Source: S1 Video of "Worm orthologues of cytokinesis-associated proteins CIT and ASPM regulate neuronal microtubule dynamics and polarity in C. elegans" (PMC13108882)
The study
The authors ask whether proteins known from cell division, including CITK-1 (a kinase-less worm relative of mammalian citron kinase) and ASPM-1, have any role in the microtubules of differentiated touch neurons in living C. elegans. They use mutants, knockdown and live imaging of the PLM neuron, which has a long axon-like anterior process and a short dendrite-like posterior process.

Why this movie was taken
It is part of the work on where CITK-1 sits in the neuron. A wild-type-background worm (L4 larvae in the related figure), held still with polystyrene beads on agarose, expresses GFP::CITK-1 (green) and EBP-2::mCherry (magenta, a protein that binds growing microtubule plus ends) in touch neurons. Overlap of the two colours looks white. Single merged panel, labelled PLM anterior process; white arrows were added by the authors. Point-scanning confocal, 1.48 frames per second (about 0.7 s apart), played at 7 per second; bleach-corrected and background-subtracted. No clock or scale bar is visible. The opening frame looks smoother than the last; why is not stated.

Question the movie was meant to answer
Where is CITK-1 in the process over time, and how does its signal relate to that of EBP-2?

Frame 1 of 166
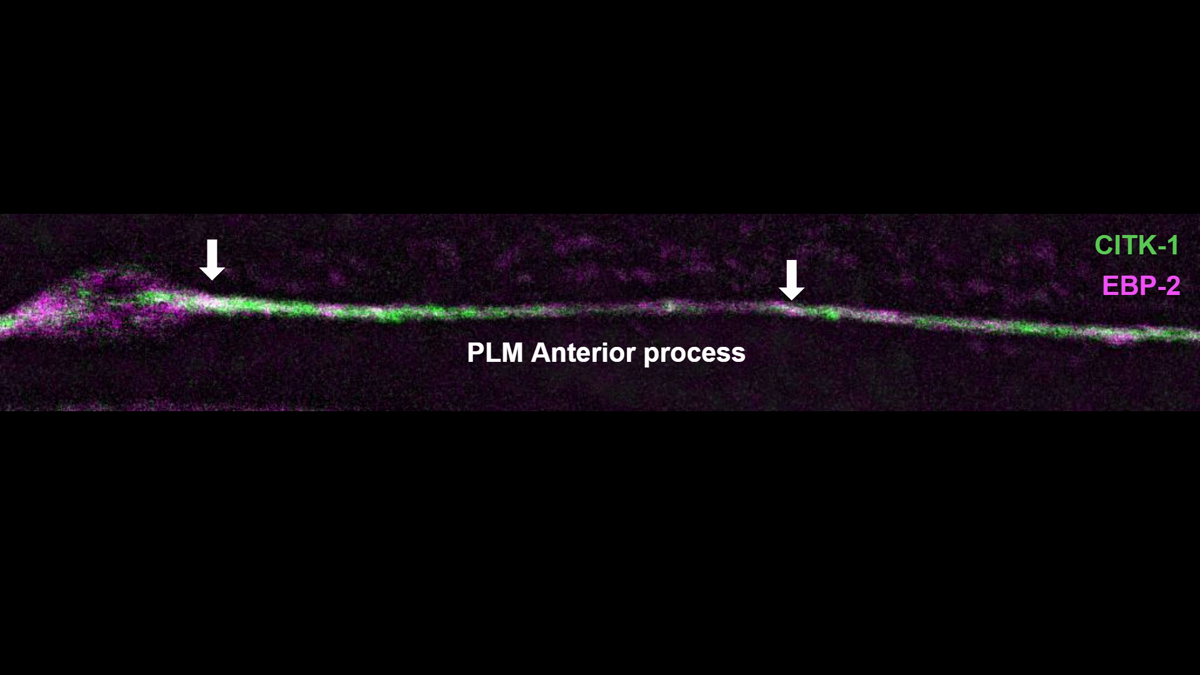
The PLM neuron, a touch receptor in the worm's tail, senses gentle touch along its long anterior process, which depends on a dense bundle of microtubules for support and as tracks for transport. Other work shows that these microtubules are mostly stable, overlapping and oriented plus-end-out in this process, with a few ends still growing. EBP-2 binds those growing plus ends, so a moving EBP-2 comet reports polymerisation and its direction. CITK-1's mammalian relative works at the midbody of dividing cells; this neuron no longer divides, so the experiment asks whether CITK-1 sits statically along the bundle, travels with growing ends, or occupies sites where growth starts or passes.

At the outset, CITK-1 already extends from the cell body along the whole visible process, in uneven stretches rather than a uniform fill, which fits association with the bundle but does not prove it. EBP-2 fills much of the cell body, probably as a soluble pool, and is patchy in the process. The two signals overlap where the process leaves the cell body and at a site farther along, both marked by the authors. In so thin a process, overlap alone cannot show binding, and one frame cannot distinguish growing ends from stationary accumulations.

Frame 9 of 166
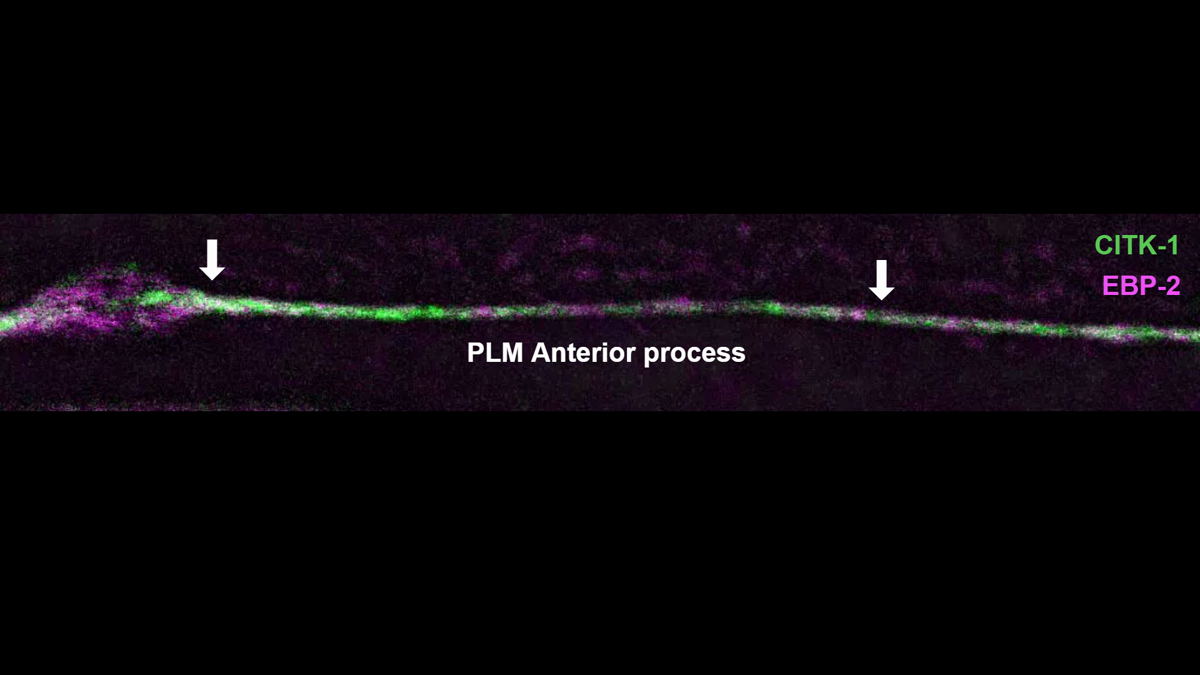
The EBP-2 pattern in the process rearranges while much of the CITK-1 stays put, as expected if a few ends grow along a more persistent bundle. The proximal CITK-1 stretch remains strong, whereas the EBP-2-rich overlap where the process leaves the cell body weakens. At the distal site, the earlier bright CITK-1 patch is lost, and a compact EBP-2 spot now lies farther from the cell body, with CITK-1 beside and just ahead of it rather than fully overlapping.

The authors' distal arrow also moves outward, suggesting they are following a plus-end-out growing end. That link is uncertain: the pattern changes once and then holds even in its noise, so some frames are probably repeats. If so, little real time passed, and a different EBP-2 accumulation may have appeared. CITK-1 is clearly not confined to EBP-2 sites, but travel with growing ends remains unproven.

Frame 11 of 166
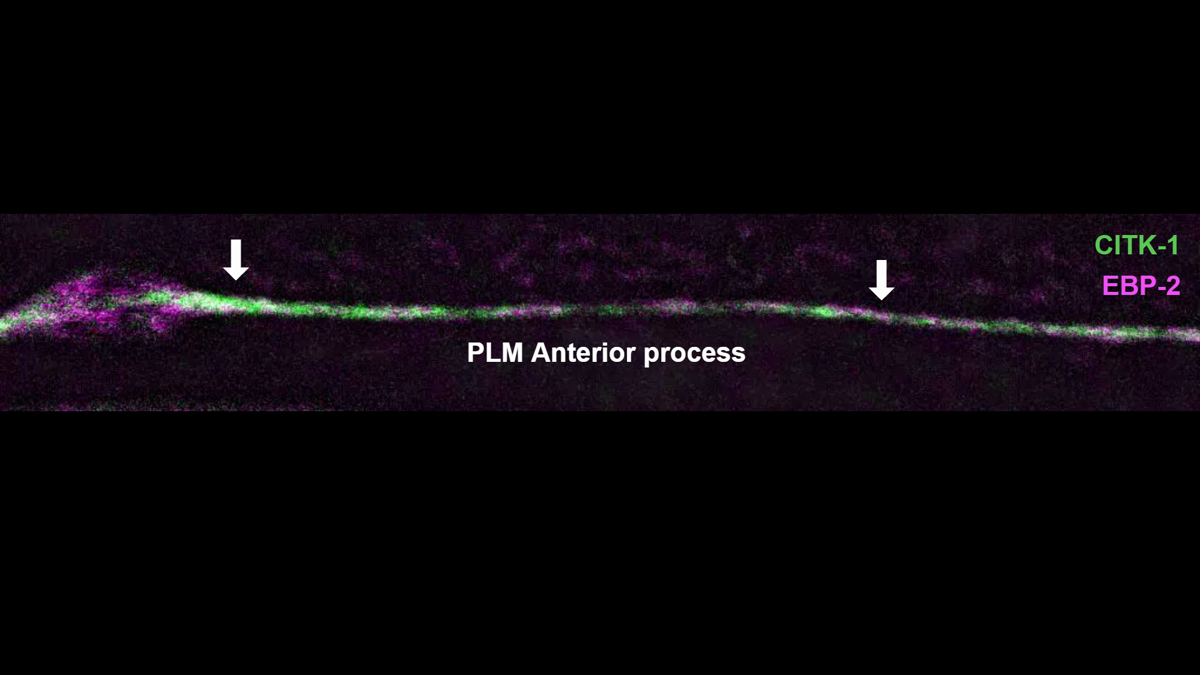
CITK-1 keeps its overall distribution along the process while its fine pattern changes. The long stretch beyond the start of the process breaks into weaker patches mixed with EBP-2, yet that region still holds about the same share of the CITK-1 signal, so a change in local detection is as likely as protein leaving the bundle. CITK-1 overlapping EBP-2 becomes stronger and more continuous where the process leaves the cell body. Near the distal arrow, the brightest CITK-1 patch now lies farther out, just behind an EBP-2-rich segment. Another EBP-2 patch midway along the process hardly moves, so not every accumulation behaves like a comet.

The change occurs in one step and then holds, probably a single new acquisition. The authors' proximal arrow shifts outward afterwards with no matching change in the neuron, so it cannot count as evidence of growth. If the distal CITK-1 patch is one structure, it moved several process-widths in about 0.7 s, which seems too far for plus-end growth, though there is no scale; transport, binding turnover or noise could also explain it.

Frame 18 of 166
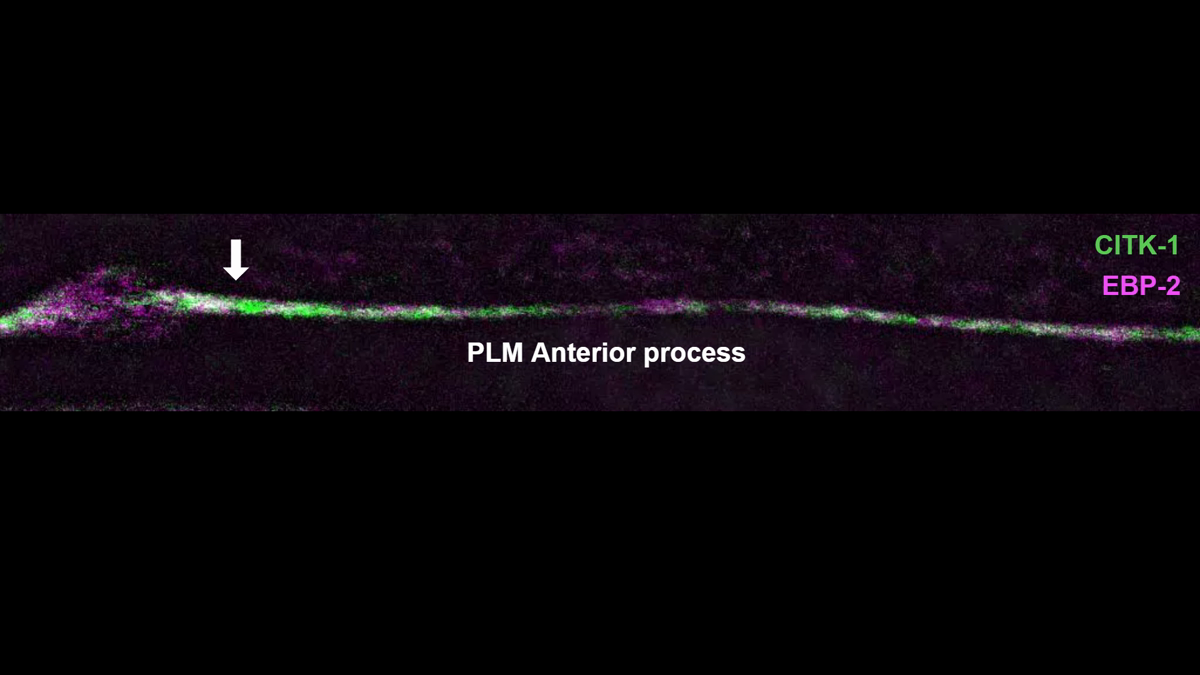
CITK-1 now gives a first hint of directed movement: near the cell body its brightest patch steps outward in two successive acquisitions, about 1.4 s, by roughly one to one and a half process-widths each time. It ends as a compact spot just past the authors' proximal arrow. The overlap with EBP-2 stays just behind it and shifts outward less regularly, while the cell body does not move, so drift is not the cause. CITK-1 carried by something growing or walking outward would fit; so would neighbouring patches brightening in turn. CITK-1 lies ahead of the EBP-2 rather than on a distinct comet.

Farther out, the CITK-1 patch behind the distal arrow fades and the EBP-2-rich segment there weakens, while CITK-1 brightens just beyond the arrow and stays nearby through the second step, more like a local site than a travelling particle. The authors drop their distal arrow while the neuron's pattern is unchanged, so its loss does not mark a catastrophe or the end of growth. The midway EBP-2 patch stays put and brightens, still unlike a comet.

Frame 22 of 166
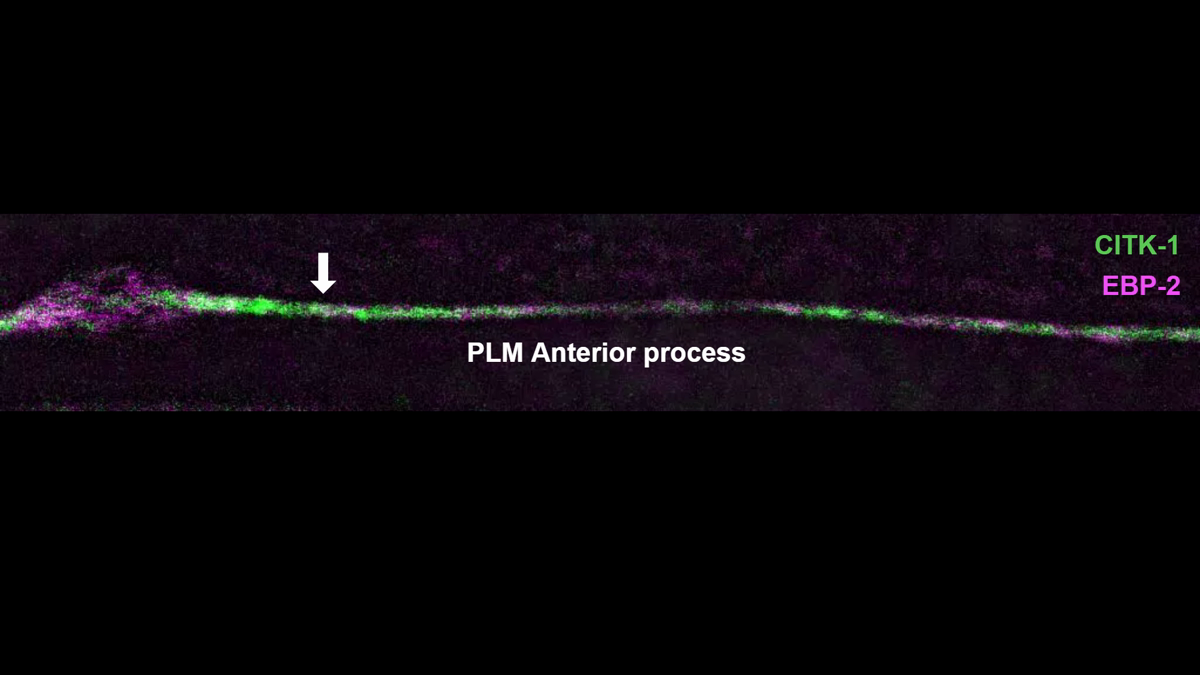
CITK-1's compact accumulation near the cell body takes another small step outward, by about one process-width, so it now looks like a slowly advancing patch more than a fixed site. The pattern changes only once, probably one new acquisition. The spot stays bright and broadens outward, with the EBP-2 overlap directly behind it. The next CITK-1 patch along fades, and CITK-1 is brighter beyond the new arrow position. Farther out, another CITK-1 stretch brightens where signal was more mixed. These larger changes could be one patch moving or separate sites gaining and losing signal.

EBP-2 weakens overall where the process leaves the cell body, and the midway EBP-2 patch dims in place, again unlike a travelling comet. The authors move their arrow before the neuron's pattern changes; it then marks weak overlap between CITK-1 patches, well ahead of the advancing spot. They may be following an EBP-2 end there, but no distinct comet is visible to confirm growth. Slow outward movement of CITK-1 on the bundle is possible, though noise and uneven binding remain alternatives.

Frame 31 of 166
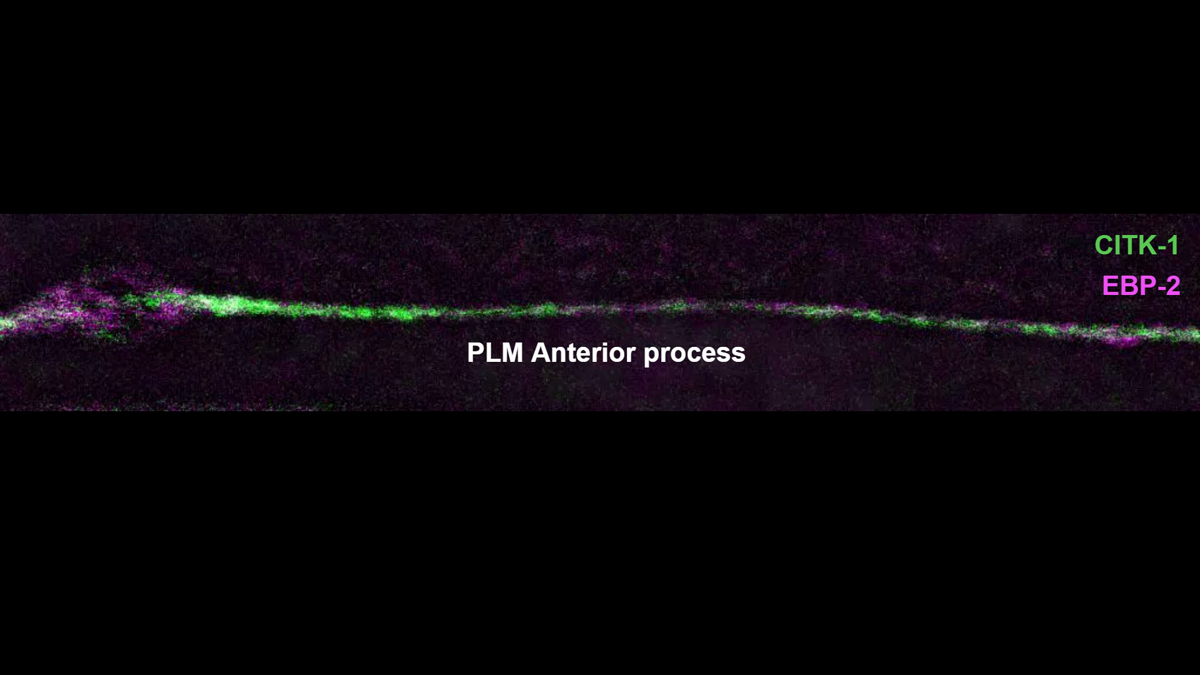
CITK-1's compact patch near the cell body advances once more and is then lost, ending an outward sequence of about four acquisitions. The pattern changes twice here, probably two acquisitions: in the first the patch lies farther out again, and in the second CITK-1 is strongest back where the process begins, with EBP-2 overlap. A patch that left, released or faded would look the same, and the sequence is too short to tell them apart.

CITK-1 and EBP-2 also meet briefly ahead of it, but that spot does not travel as a growing end should. The weak overlap under the arrow sharpens into a compact EBP-2-rich spot with CITK-1 just behind it, in almost the same place, then is gone with no clear successor farther out. A short-lived or paused end is possible, as is noise. The authors remove their arrow before the spot disappears.

The midway EBP-2 patch brightens and dims in place, while a distal one fades and returns near the same position. Such recurrence suggests favoured sites or fluctuating detection, rather than comets.

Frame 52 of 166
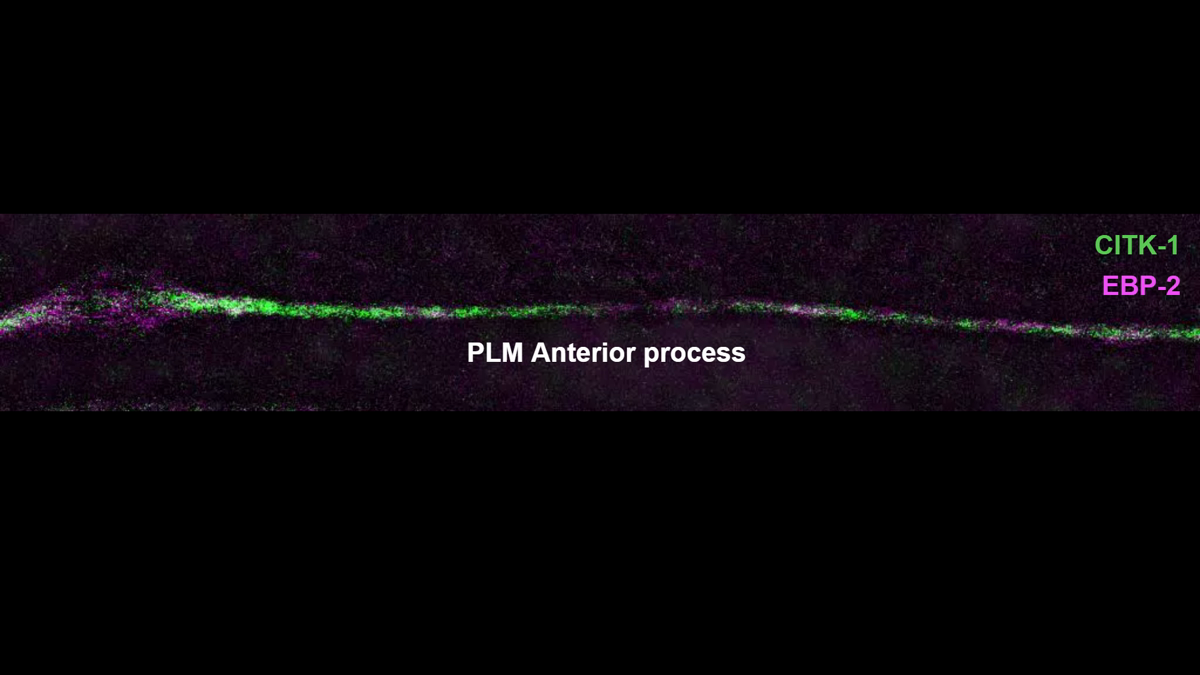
CITK-1 remains concentrated where the process leaves the cell body through probably five new acquisitions, about 3.5 s, so this is a lasting zone of enrichment, yet within it the brightest CITK-1 patch again steps outward, from acquisition to acquisition, by about half to one and a half process-widths at a time. This repeats the earlier outward sequence in the same place. Such an order is uncommon by chance, but EBP-2 does not advance with it this time, so the patch is not simply riding an EBP-2-marked end. CITK-1 also repeatedly forms a narrow strand reaching back into the cell body, with patchier EBP-2 on either side. It probably marks microtubules gathering into the process, though no microtubule marker confirms that.

Late in the interval, farther along the proximal process, an EBP-2 spot touching CITK-1 lies farther out in each of three successive acquisitions. That outward order could reflect a growing plus end, but each step spans about three process-widths, long for polymerisation in 0.7 s, and separate patches appearing in turn would look the same. The midway EBP-2 patch recurs in place and then weakens, while the distal one fades and returns close to its old site, again favouring recurrent sites or noise over comets.

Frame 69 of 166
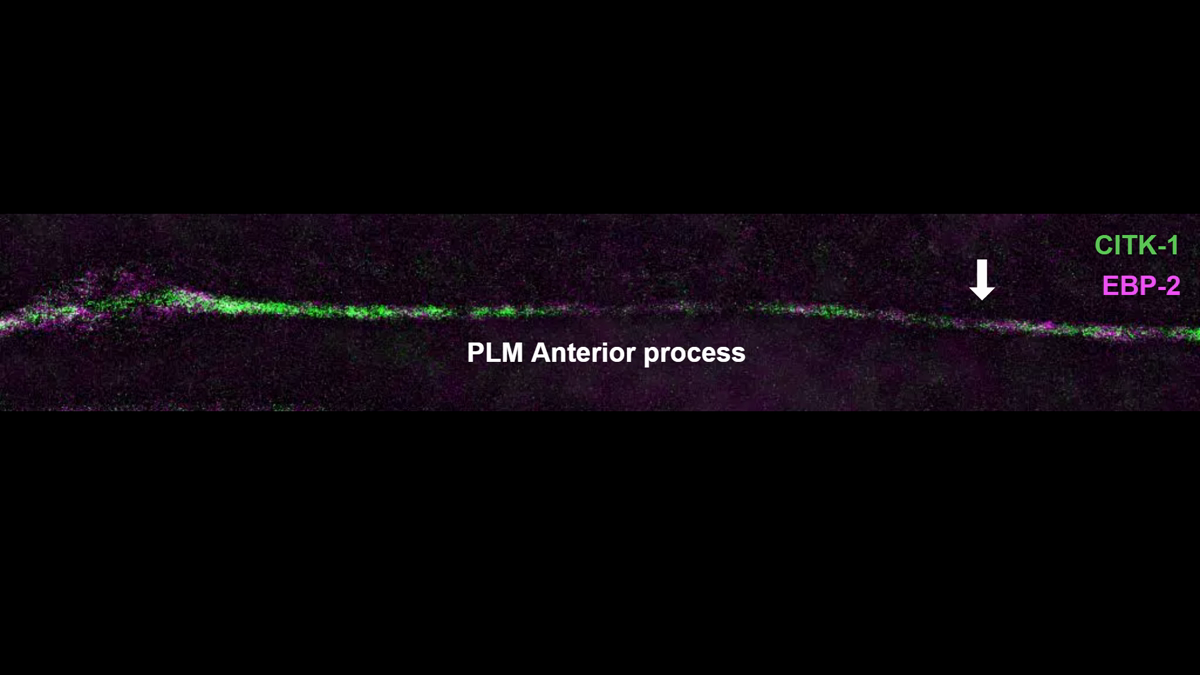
CITK-1 keeps its uneven distribution along the bundle through at least three new acquisitions, so regional preference looks more durable than any single patch. CITK-1 stays strong where the process begins. A second proximal accumulation brightens in nearly the same place, then spreads into a more continuous stretch, without a clear travelling particle. The middle of the process remains poor in CITK-1 while its EBP-2 patch brightens and dims in place. Relative to EBP-2, CITK-1 is two to three times lower there than nearer the cell body. A focus dip would dim both proteins, so it cannot alone explain this; local bundle composition could.

Farther out, a compact CITK-1 patch gives way in one step to an EBP-2-rich segment, with mixed CITK-1 and EBP-2 signal at its cell-body side. The authors' new arrow marks that mixed edge. CITK-1 trailing a growing end would fit, but a single position shows no movement; a local exchange of signal or noise is equally possible. Real growth would have to show outward displacement.

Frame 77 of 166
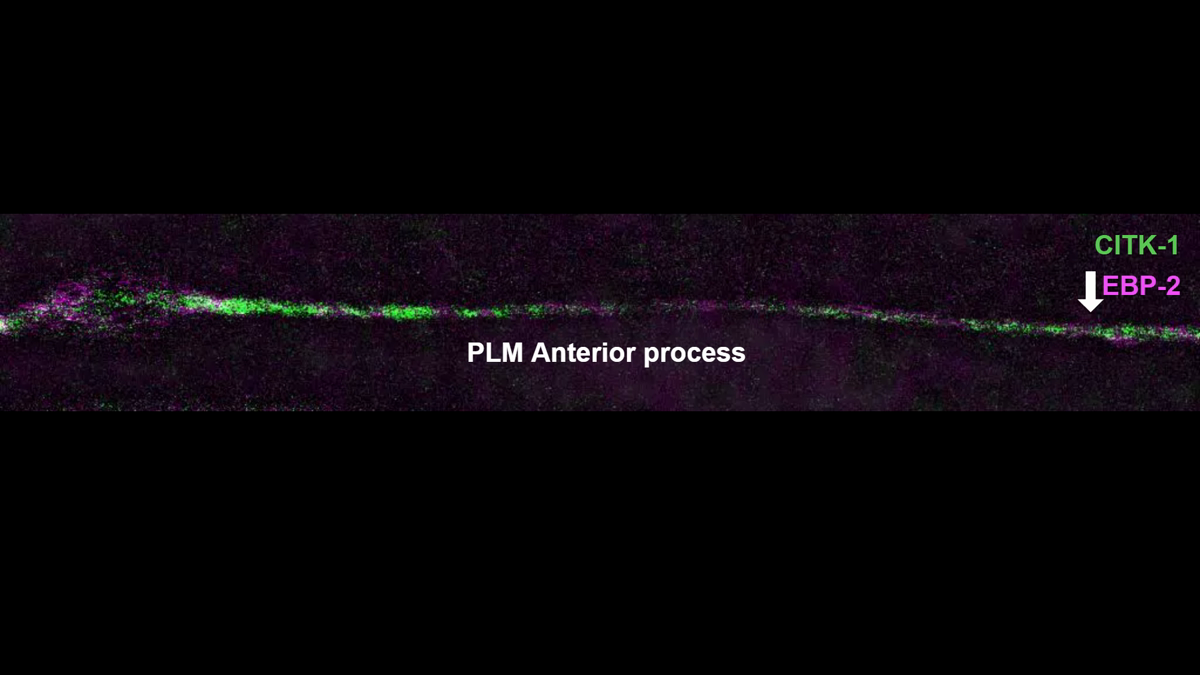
The outward displacement expected of a growing plus end does not appear cleanly, and this weakens the idea of CITK-1 trailing a comet. Across probably two new acquisitions, EBP-2 first concentrates under the authors' arrow, on the cell-body side of its earlier peak, with CITK-1 just ahead. The spot then vanishes, leaving CITK-1 patches along that stretch. The arrow jumps outward only afterwards, while the neuron's pattern is unchanged. It now marks the near edge of a mixed CITK-1/EBP-2 site that already carried both signals, so that site need not be the same end arriving. A growing end could have moved there between acquisitions, but separate patches or noise fit as well.

Near the cell body, CITK-1 holds two accumulations, one just past where the process begins and one farther along. The outer one stays almost in place and sharpens without matching EBP-2, suggesting favoured binding regions on the bundle. Inside the cell body, the CITK-1 strand looks more scattered but still leads into the process, and with the signal now weaker that need not mean it is coming apart.

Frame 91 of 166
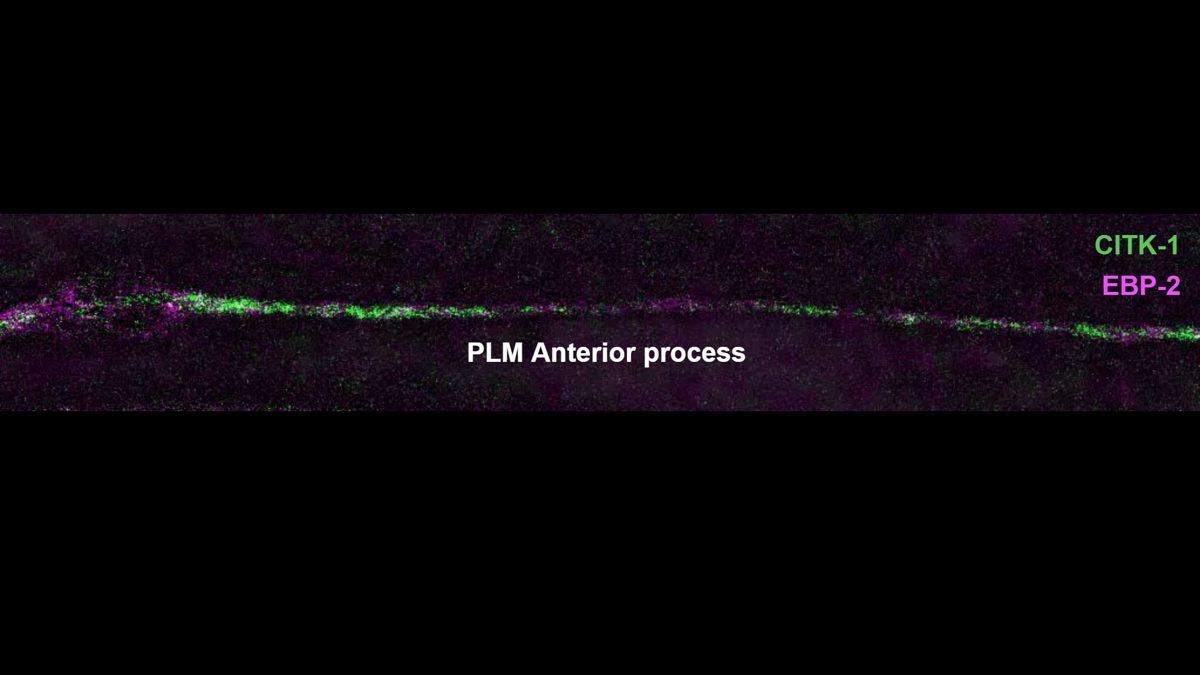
EBP-2 keeps returning to one distal site through at least four new acquisitions, so this site looks more like a local accumulation than a growing plus end passing through. Overlap with CITK-1 first spreads under the authors' arrow. EBP-2 then strengthens just beyond it along one edge of the process, with CITK-1 mostly on the opposite side. The signals later mix again, and finally a compact CITK-1 patch forms on the cell-body side while EBP-2 remains nearby. A paused end or a pocket of EBP-2 beside the bundle could explain this. The lateral separation shows that some apparent co-localisation here is only proximity.

Near the cell body, CITK-1 stays enriched where the process begins. Its second accumulation persists through most of the interval, then broadens toward the cell body rather than outward. The middle stays comparatively poor in CITK-1. This supports regional binding preferences with changing local occupancy, not CITK-1 carried steadily by plus ends, although noise still limits how far individual patches can be followed.

